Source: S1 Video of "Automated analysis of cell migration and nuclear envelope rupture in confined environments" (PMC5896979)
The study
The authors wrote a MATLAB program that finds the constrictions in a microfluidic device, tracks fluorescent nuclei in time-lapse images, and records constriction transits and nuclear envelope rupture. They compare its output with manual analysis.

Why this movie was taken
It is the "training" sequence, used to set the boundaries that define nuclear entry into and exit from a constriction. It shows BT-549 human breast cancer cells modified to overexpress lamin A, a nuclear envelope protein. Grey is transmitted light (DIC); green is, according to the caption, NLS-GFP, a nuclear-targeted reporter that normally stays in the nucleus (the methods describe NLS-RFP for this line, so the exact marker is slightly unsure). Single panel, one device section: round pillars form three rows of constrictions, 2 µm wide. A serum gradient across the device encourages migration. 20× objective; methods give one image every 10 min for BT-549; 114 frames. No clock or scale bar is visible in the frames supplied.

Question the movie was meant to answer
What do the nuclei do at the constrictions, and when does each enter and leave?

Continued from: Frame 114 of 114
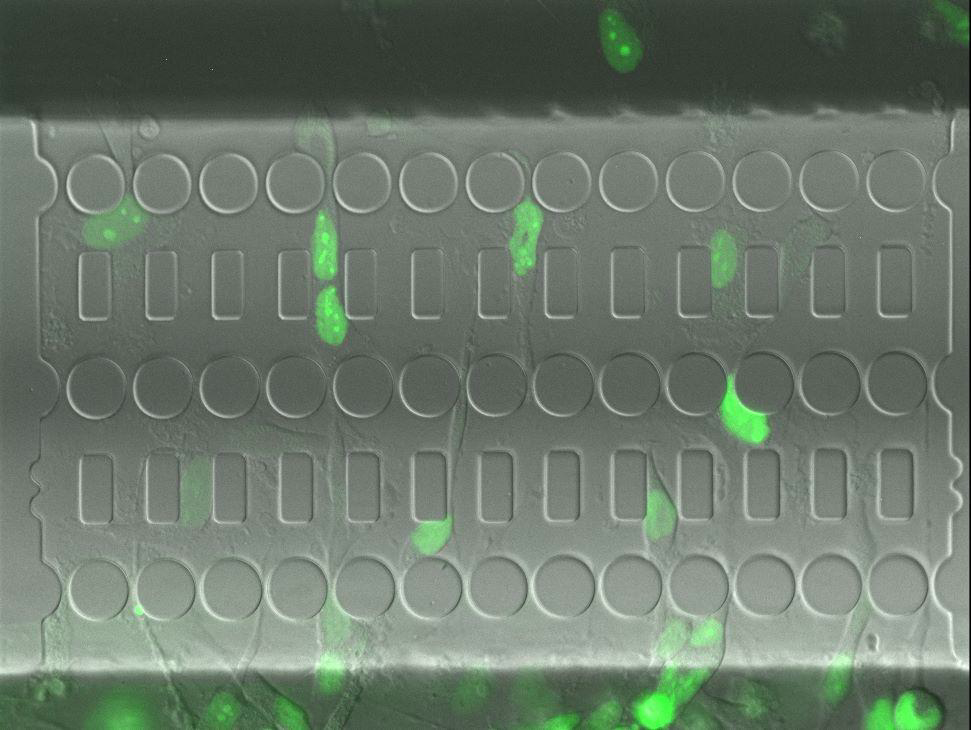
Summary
BT-549 cells extend thin processes and granular cytoplasm through 2 µm gaps, then bring the nucleus through behind them. Actomyosin pulling on adhesions ahead probably drives this, against a stiff, lamin A-rich nucleus and any anchored rear. Over about 19 hours (from frame number at 10 min per image), nuclei arrive, probe, wedge, withdraw or change gaps, and some cross.

The first clear crossing comes at about 40–50 min. A last-row nucleus squeezes slowly between about 1.5 and 4.3 h, but its rear clears within about 20 min. Between about 6.5 and 11 h several nuclei cross the first row, some after prolonged wedging and one within about half an hour of arriving. Between about 13 and 17.5 h many cross the second and last rows, often going from tip to free nucleus in 10–30 min. Three nuclei pass all three rows. Most round into ovals after a gap, suggesting elastic recovery. Movement is not strictly forward: one nucleus recoils from the last row at about 17 h and again by 18.3 h, then starts forward again.

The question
The movie answers this partly. Nuclei taper at a gap, become teardrops, then hourglasses, and usually release quickly once most of their contents are beyond the neck. Search and wedging usually take longest, and entry can reverse.

Passage is clear, to within one or two frames, at 5–6, 40–41, 58–59, 64–65 and 67–68 (first row), 33–34, 82–83 and 102–103 (second row), and 52–53 and 96–97 (last row). Exact entry is less clear because tips advance and withdraw, nuclei overlap, and faint leading signal may be cytoplasm. Entry and exit times therefore depend on the chosen boundaries. Wedging persists to frame 114. No rupture is clearly established: the four crossing nuclei followed most closely show no sustained fall in total reporter signal, whereas a seeding-side nucleus entering mitosis visibly disperses it (frame 42). Brief or mild leakage could still be missed at 10-minute sampling.

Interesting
1. One nucleus that crosses all three rows (about frames 40, 60 and 81) is probably a daughter from the division at frame 30, so its first passage came about 100 min after the split. A newly rebuilt nucleus may deform more easily. Confidence is moderate for the lineage and low for the cause; tracking daughters with a cell-cycle reporter and lamin label would test it.

2. The former crescent takes over two hours at the first row (about 54–68), about one hour at the second (85–91), then recoils at the last while trailing a rear process (98–113). Pull and rear anchorage may set the rate as much as nuclear stiffness. The behaviour is clear but the cause is a guess. Cutting the rear process by laser, or imaging adhesions and myosin, would test it.

3. Two nuclei travel in tandem through the first and second rows. They overlap below the first row from about frame 20, pass it about two hours apart, and later advance and reverse together, although their spacing changes about twofold. One binucleate cell or two coupled cells would both fit; a membrane label would decide, and would show whether their transits are independent.

